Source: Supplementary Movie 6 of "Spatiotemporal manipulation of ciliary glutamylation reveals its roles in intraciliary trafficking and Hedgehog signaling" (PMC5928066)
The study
The authors use a drug-triggered system in living mouse NIH3T3 fibroblasts to bring an enzyme to the axoneme, the microtubule core of the primary cilium. Rapamycin makes an FKBP-tagged protein bind an FRB-tagged one. Here FKBP is on CCP5CD, the catalytic domain of a deglutamylase (an enzyme that removes glutamates added to tubulin), and FRB is on MAP4m, which sits on the axoneme.

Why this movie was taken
To film intraflagellar transport (IFT), the motor-driven traffic along the cilium, with and without the enzyme recruited. The cells stably express Neon-IFT88, which labels IFT particles (shown in greyscale), and also carry mCherry-FRB-MAP4m and CCP5CD-Cerulean3-FKBP (not shown). Left panel: before rapamycin (-Rapa); right panel: after 30 min of rapamycin (+Rapa 30 min; 100 nM in the paper). One image every 200 ms; the caption says for 15 s, but the file has only 24 frames, so its exact time span is unsure. No clock is printed. Scale bar 4 µm.

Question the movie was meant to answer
How is Neon-IFT88 distributed and how does it move in a cilium before and after rapamycin, and is there any difference?

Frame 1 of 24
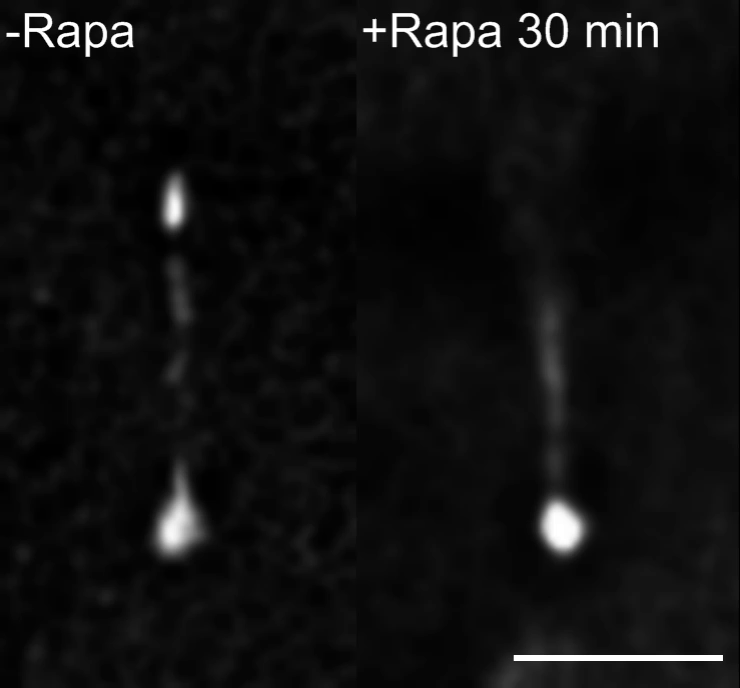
The primary cilium builds and maintains itself through IFT: kinesin-2 carries IFT trains from the basal body to the tip along the axoneme's doublets, and dynein-2 brings them back. IFT88 belongs to the IFT-B complex, so Neon-IFT88 marks trains and the pools where they assemble or turn around. Axonemal tubulin carries glutamate side chains, which in other work influence motor behaviour. Rapamycin should dock the CCP5 catalytic domain on MAP4m along the axoneme and strip those glutamates, testing whether traffic depends on them.

Before rapamycin, the cilium holds IFT88 in two large stores about 6 µm apart: a broad one, presumably at the base, tapering into the shaft, and a compact one at the presumed tip. Short, dim segments between them are probably trains in transit, separated by nearly empty axoneme.

After 30 min of rapamycin, IFT88 is still concentrated at the base, but the shaft carries a faint, rather continuous signal that fades distally without a bright tip pool. Fewer trains reaching the tip could explain this, but so could a distal end tilted out of focus, and the two panels may not show the same cilium. A single frame cannot show direction or speed.

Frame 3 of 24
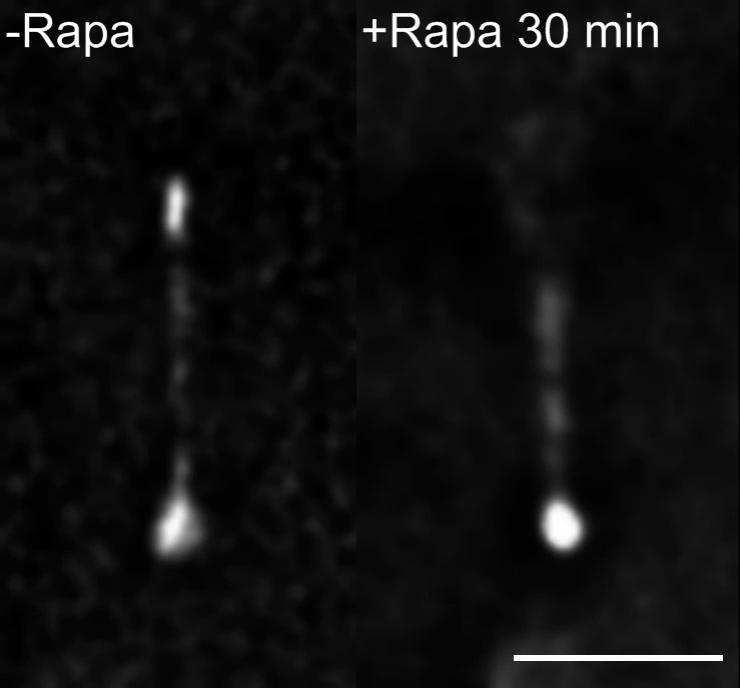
After rapamycin, IFT88 is probably carried in discrete trains, and one may already be heading for the base. The almost continuous shaft signal resolves into two segments with a gap between them, and the proximal one shifts about 0.3 µm baseward in the last step, as dynein-2 cargo would, although a change in overlapping trains could look similar. The outer edge of the distal segment lies a little farther from the base. Traffic has therefore not simply frozen. A faint, blurred trail bends away beyond this segment, which strengthens the possibility that the distal cilium, perhaps including its tip pool, lies out of focus.

In the untreated cilium, the two stores persist while the dim IFT88 between them is redistributed: the distal segment loses its tipward part, while the middle one splits briefly and then stands as a spot in nearly its old place. The taper above the base now ends in a small spot, which may be a train entering the shaft. The tip store lengthens toward the base by about 0.15 µm, perhaps as a train arrives or leaves, but this is near the noise.

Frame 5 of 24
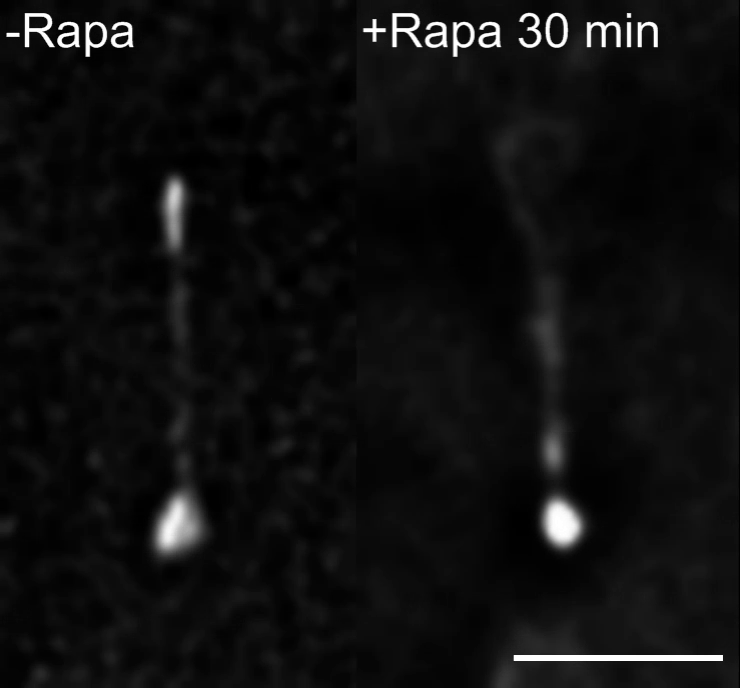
After rapamycin, dynein-2 is probably still returning trains along the axoneme. The proximal IFT88 segment moves toward the base by about 0.7 µm over two steps, staying separate from the basal pool and ending brighter and more compact. At 200 ms per frame this is about 1.7 µm/s, fast for mammalian IFT. If the 24 frames span 15 s it is nearer 0.5 µm/s, so the speed cannot yet be interpreted. A fresh train appearing near the base while the older one fades could look similar. Farther out, the shaft signal dims, and the faint trail now runs continuously into a ring-like end. This supports a longer cilium with its distal end bent or out of focus, so a missing tip pool remains unproven.

Before rapamycin, the taper above the base reaches outward and becomes a faint separate patch, consistent with kinesin-2 carrying a train into the shaft, though it is close to noise. The tip store lengthens further toward the base, perhaps as a train arrives or departs.

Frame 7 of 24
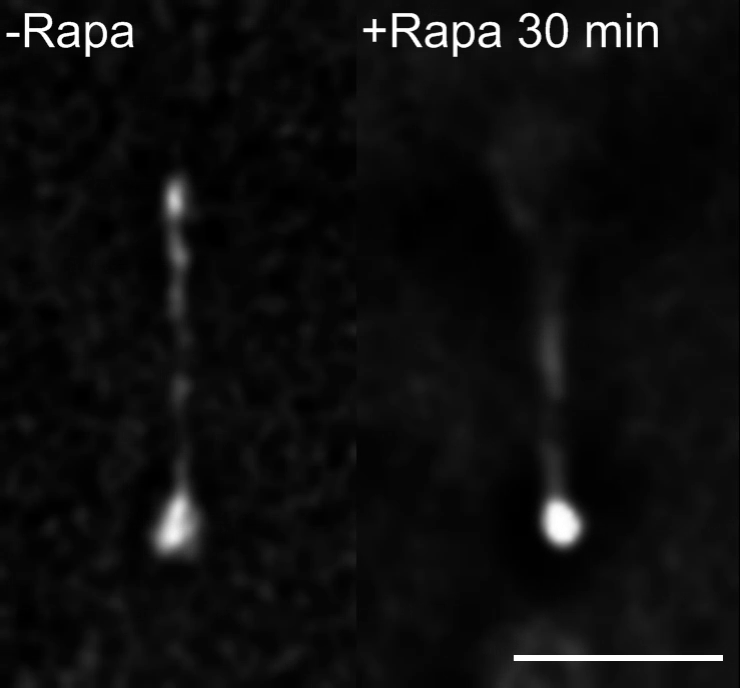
After rapamycin, dynein-2 probably continues carrying IFT88 toward the base. The proximal train barely shifts at first, then loses its separate outline, leaving a dim strand joined to the basal pool. That fits a train reaching the base and dispersing, but the pool is too bright to show any gain, and the train could simply have left focus. The mid-shaft segment also shifts baseward by about 0.6 µm over the two steps, so retrograde movement probably does not stop after CCP5 recruitment. The ring-like end blurs into a faint disc, probably by leaving focus, while the trail leading to it persists.

Before rapamycin, the tip store extends baseward and then splits into a compact tip pool and a separate segment just below it. This favours departure of a returning train over arrival, although an incoming train nearing the tip remains possible. A clearer patch now lies about 0.8 µm beyond the earlier patch above the base. Kinesin-2 could have carried it there, but a dim spot was already present close to this place, so its identity is uncertain.

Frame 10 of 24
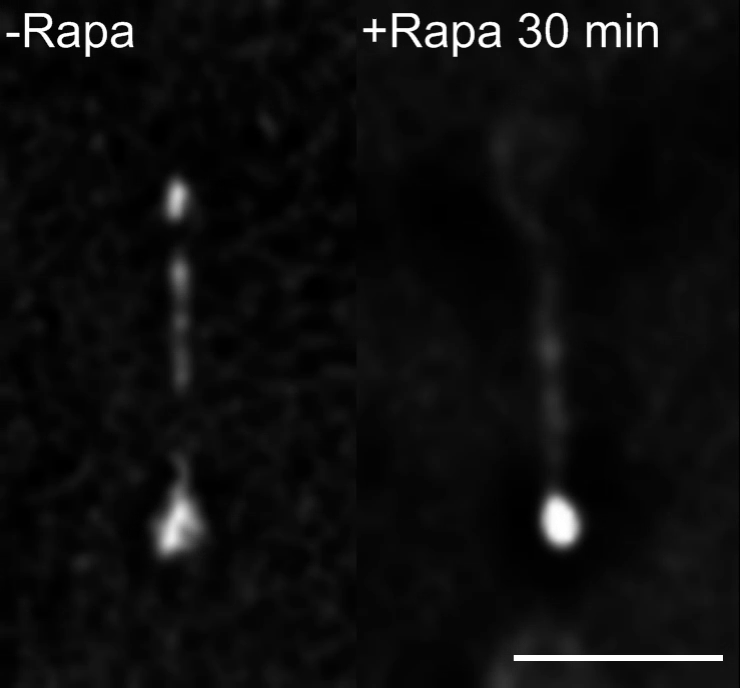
Before rapamycin, dynein-2 is now the likelier driver of the segment below the tip: it keeps moving toward the base, about 0.14 µm per frame and 0.4 µm in all, while empty axoneme opens behind it and the tip store stays put. This steady movement makes a returning train much more likely than an arriving one. The proximal patch edges outward only 0.2–0.3 µm and blends with fainter spots ahead. Opposing trains may be meeting there, but their identities cannot be kept apart.

After rapamycin, the mid-shaft IFT88 divides. A dim spot remains almost in place, while a second segment separates below it and moves about 0.3 µm baseward over two steps, filling much of the former gap. Part of a train may be continuing by retrograde transport while the rest lags, though overlapping trains would look similar.

The distal bend becomes clearer and visibly joins the shaft again, so the earlier blurring of its end was probably focal rather than IFT88 loss. No bright tip pool appears there, but the faint, ring-like end remains poorly resolved.

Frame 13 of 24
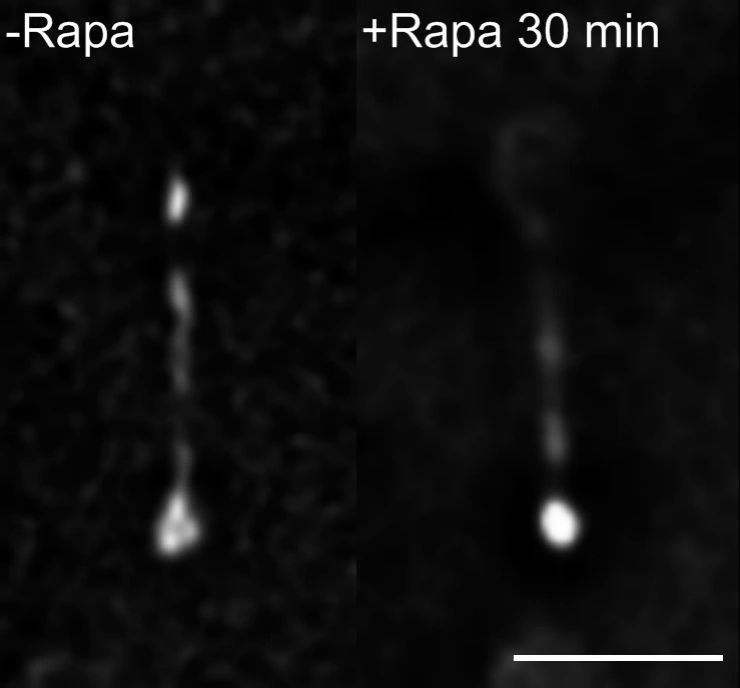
After rapamycin, dynein-2 probably carries the segment that separated from the mid-shaft spot toward the base. It moves about 0.8 µm in three steps, most of it in the first, and brightens into a compact train about 1.5 µm above the base with a gap opening behind it; the last step is very short. The mid-shaft spot hardly moves throughout, so some IFT88 may pause while a train moves on, though trains passing through each other could look similar. Slowing or pausing in one cilium cannot be pinned on lost glutamates. The distal end now resolves as a hook, still without a bright tip pool.

Before rapamycin, dynein-2 probably keeps hauling the train that left the tip: the segment moves toward the base at every step, about 0.4 µm in all, and now runs into the fainter mid-shaft IFT88, whose proximal edge stays put. At 200 ms per frame this is roughly 0.6 µm/s, within the 0.3–0.7 µm/s reported for mammalian IFT [PMC4171540]; over 15 s it would be only about 0.2 µm/s. Near the base, a small spot appears above the pool and then lengthens outward, perhaps another kinesin-2 train entering, though this rests on one step.

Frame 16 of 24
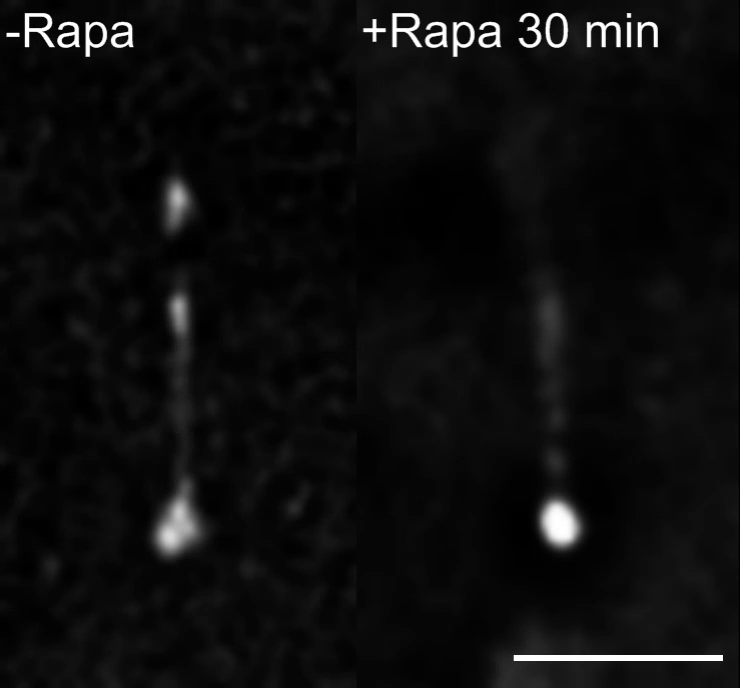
Before rapamycin, dynein-2 probably continues to return the train that left the tip. It moves another 0.3–0.4 µm toward the base, unevenly, and remains a distinct, compact segment rather than dispersing into the mid-shaft IFT88. That IFT88 breaks into dim spots, then forms a faint strand reaching almost to the base. An outgoing train probably joins it, because the proximal signal shifts outward over two steps, but returning material spreading baseward could look similar. The small spot that follows above the base quickly merges with the taper, so it is not clear evidence of a new train entering.

After rapamycin, the segment near the base shrinks, dims and shifts about 0.4 µm baseward, so its hold was at most a brief pause. The mid-shaft peak now lies about 0.6 µm farther out. The old spot may be moving tipward, or fading as a returning train approaches from the distal shaft. Traffic therefore continues, but its direction there is unresolved. The hook fades again, probably leaving focus.

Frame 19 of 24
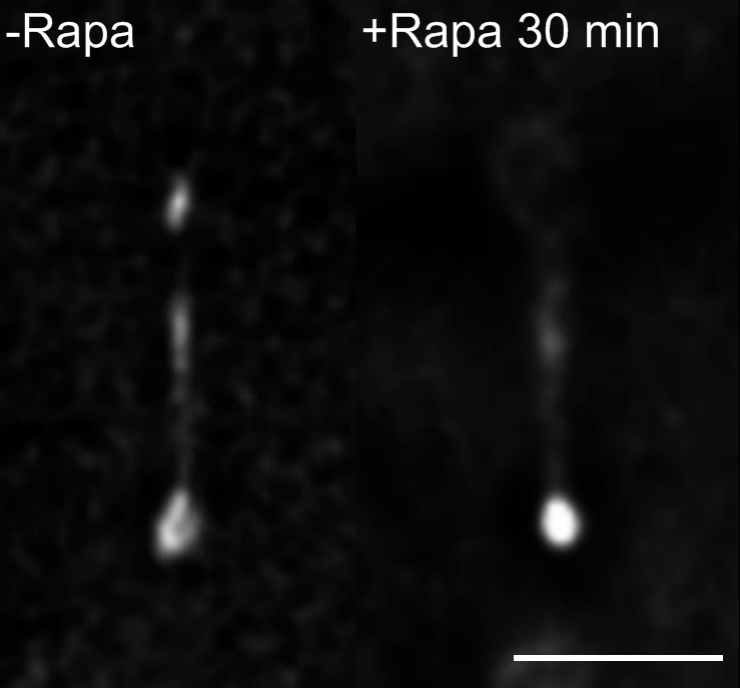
Before rapamycin, the returning train probably slows where it meets outgoing traffic. Its segment barely moves for two steps, then blurs into a longer stretch centred about 0.3 µm closer to the base. Meanwhile, two faint spots nearer the base move tipward by about 0.3 µm and then perhaps another 0.5 µm, strengthening the case for kinesin-2 trains leaving the base. Some of the final lengthening may therefore be arriving IFT-B rather than dynein-2 movement. The tip store stays put.

After rapamycin, dynein-2 probably drives the mid-shaft IFT88, whose peak moves steadily baseward, about 0.5 µm over three steps. This favours the earlier alternative that the outward-lying peak was a train returning from the distal shaft, not the old spot moving tipward. The segment near the base fades into a dim strand, as if delivered or dispersed. Retrograde transport thus probably persists after CCP5 recruitment, while outward movement remains unproven. The ring-like distal end returns, again consistent with changing focus.

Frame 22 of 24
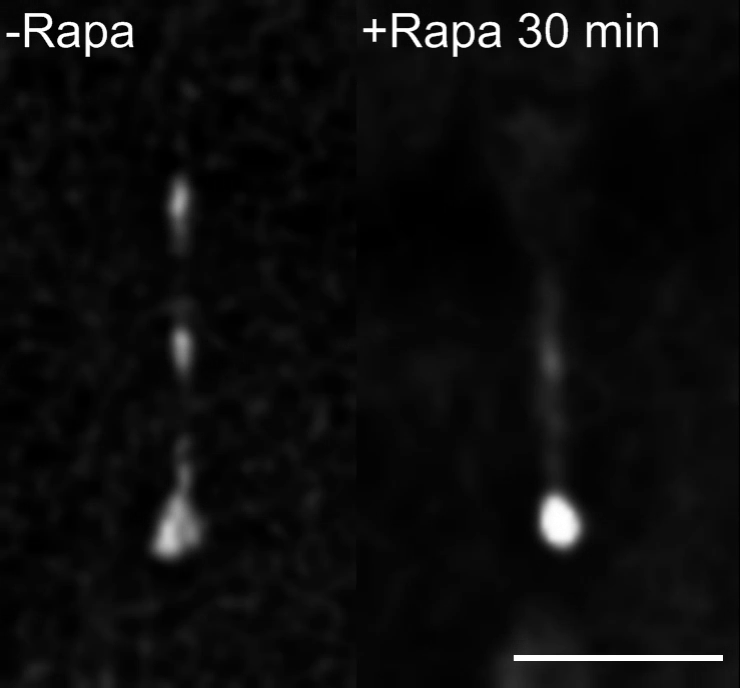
Dynein-2 probably carries a train toward the base in both cilia, at similar rates over this stretch. Before rapamycin, the stretched mid-shaft IFT88 resolves into one compact segment that moves evenly, about 0.12 µm per frame, ending 0.3–0.4 µm closer to the base. This fits a returning train separating from traffic it had met. The faint spot just ahead of it merges or fades, so the outgoing trains proposed earlier cannot be followed past it. The tip store gains a tail toward the base that lasts two frames, perhaps a new train leaving or one arriving. A small spot above the basal pool appears, then shifts slightly baseward and nearly joins the lengthening taper, so its origin is unclear.

After rapamycin, the mid-shaft peak moves another 0.3–0.4 µm baseward and keeps most of its brightness, while a faint strand still links it to the base. The treated cilium's earlier baseward segments moved roughly twice as fast as the untreated train, so nothing here suggests that retrograde movement is slower after CCP5 recruitment, but one cilium of each kind cannot show whether it is unchanged. Tipward movement remains unproven there, and the distal end blurs again.

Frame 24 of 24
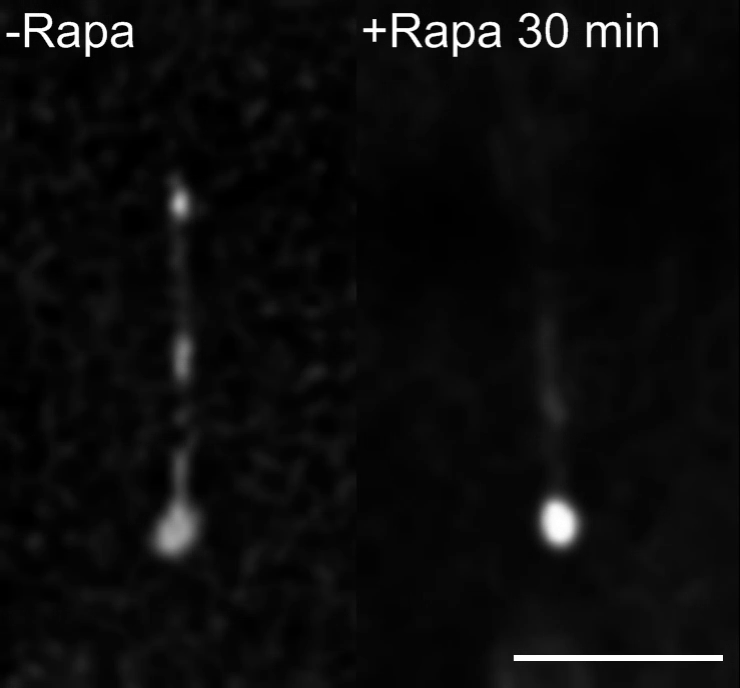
Before rapamycin, a second train is probably leaving the tip. The tail below the tip store separates into a small spot about 1 µm from it, then gives way to a faint strand running to the mid-shaft train. Departure is now favoured over arrival, although dispersal into a strand keeps this uncertain. The older returning train keeps its pace, moving about 0.2 µm farther baseward. Near the base, the taper ends as a thin strand with a faint spot ahead, perhaps an entering train.

After rapamycin, the mid-shaft peak fades, leaving dim IFT88 about 0.9 µm closer to the base. Faint signal was already there, so this need not be one train's jump. The whole shaft and hook dim, partly through focus.

Overall, IFT probably continues after CCP5 recruitment, clearest in the retrograde direction. Outward transport there, and any effect on frequency or speed, remain unresolved in one cilium per condition with an uncertain clock.

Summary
Kinesin-2 carries IFT trains from the ciliary base to the tip, and dynein-2 returns them. Neon-IFT88 marks the IFT-B particles in these trains and in the pools at either end. The 24 frames span 4.6 s at 200 ms each, or about 15 s if the caption holds.

Before rapamycin, IFT88 fills a base pool and a compact tip store about 6 µm apart, both persisting though steadily dimmer, probably through bleaching. The tip store lengthens toward the base from frame 1 and has shed a segment by frame 7 (1.2 s). This train, probably hauled by dynein-2, moves about 0.12 µm per frame and by frame 24 lies mid-shaft, about 3 µm from the tip store. A second may be leaving in frames 21–24 (4.0–4.6 s). Outgoing trains near the base are likely, clearest in frames 12–15 (2.2–2.8 s), but are lost among other signal.

After rapamycin, the base pool persists while three fainter shaft segments move baseward in turn: frames 2–6 (0.2–1.0 s), 8–16 (1.4–3.0 s) and 16–22 (3.0–4.2 s). The distal hook comes and goes, probably with focus.

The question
The movie answers this partly. Before rapamycin, IFT88 is concentrated at base and tip, with discrete trains between. After rapamycin, it is concentrated at the base, with a dim shaft and no bright tip pool, although the hooked distal end is poorly focused (frames 1, 5, 13, 24). Probable retrograde movement appears in both, about 0.12 µm per frame before and 0.28, 0.19 and then 0.14 µm per frame after. CCP5 recruitment therefore did not stop IFT, and nothing suggests slower retrograde movement. Anterograde movement is suggested before and unproven after. The movie cannot decide whether frequency, speed or tip delivery changed: each condition has one cilium, perhaps not the same one, the clock is uncertain, and recruitment and glutamate loss are not shown. The treated panel's background also carries over between neighbouring frames, unlike the untreated one, so it may have been smoothed in time, which would blur faint outgoing trains. The paper's photobleaching movie (Movie 7) compares active with inactive CCP5 directly; its caption reports hampered IFT along the axoneme but not tethering at the base.

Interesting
1. The tip store may release IFT-B in batches. Segments separate by frames 7 and 23, about 3.2 s apart by the 200 ms clock, though the second is much dimmer. In *Chlamydomonas*, trains are remodelled at the tip and leave at random intervals averaging 1.7 s [PMC5662288], so two departures show no rhythm. Confidence is moderate for the first departure and low for the interval. Photobleaching or photoactivating the tip store and making longer kymographs would test it.

2. The returning train nearly stops where it meets mid-shaft IFT88 (frames 16–18), then moves on compactly. Opposing trains might interfere, although in *Chlamydomonas* they use different tubules of each doublet [PMC11770126]. Confidence is low, because overlapping signals could mimic slowing. Two-colour imaging of IFT and dynein-2 at higher resolution could separate them.

3. The treated cilium has a hooked or ring-like distal end without a bright tip pool (frames 5, 13, 19). Deglutamylation might alter axoneme stability or tip turnaround, but this cilium may simply have been bent beforehand. In Movie 7, before bleaching, IFT88 spreads diffusely at the distal end without a compact tip pool with either active or inactive CCP5, and in Movie 4 the membrane of a CCP5-recruited cilium forms no hook. Confidence in any treatment effect is very low. Z-stacks of the same cilia before and after rapamycin, with catalytically dead CCP5 and glutamylation staining, would test it.

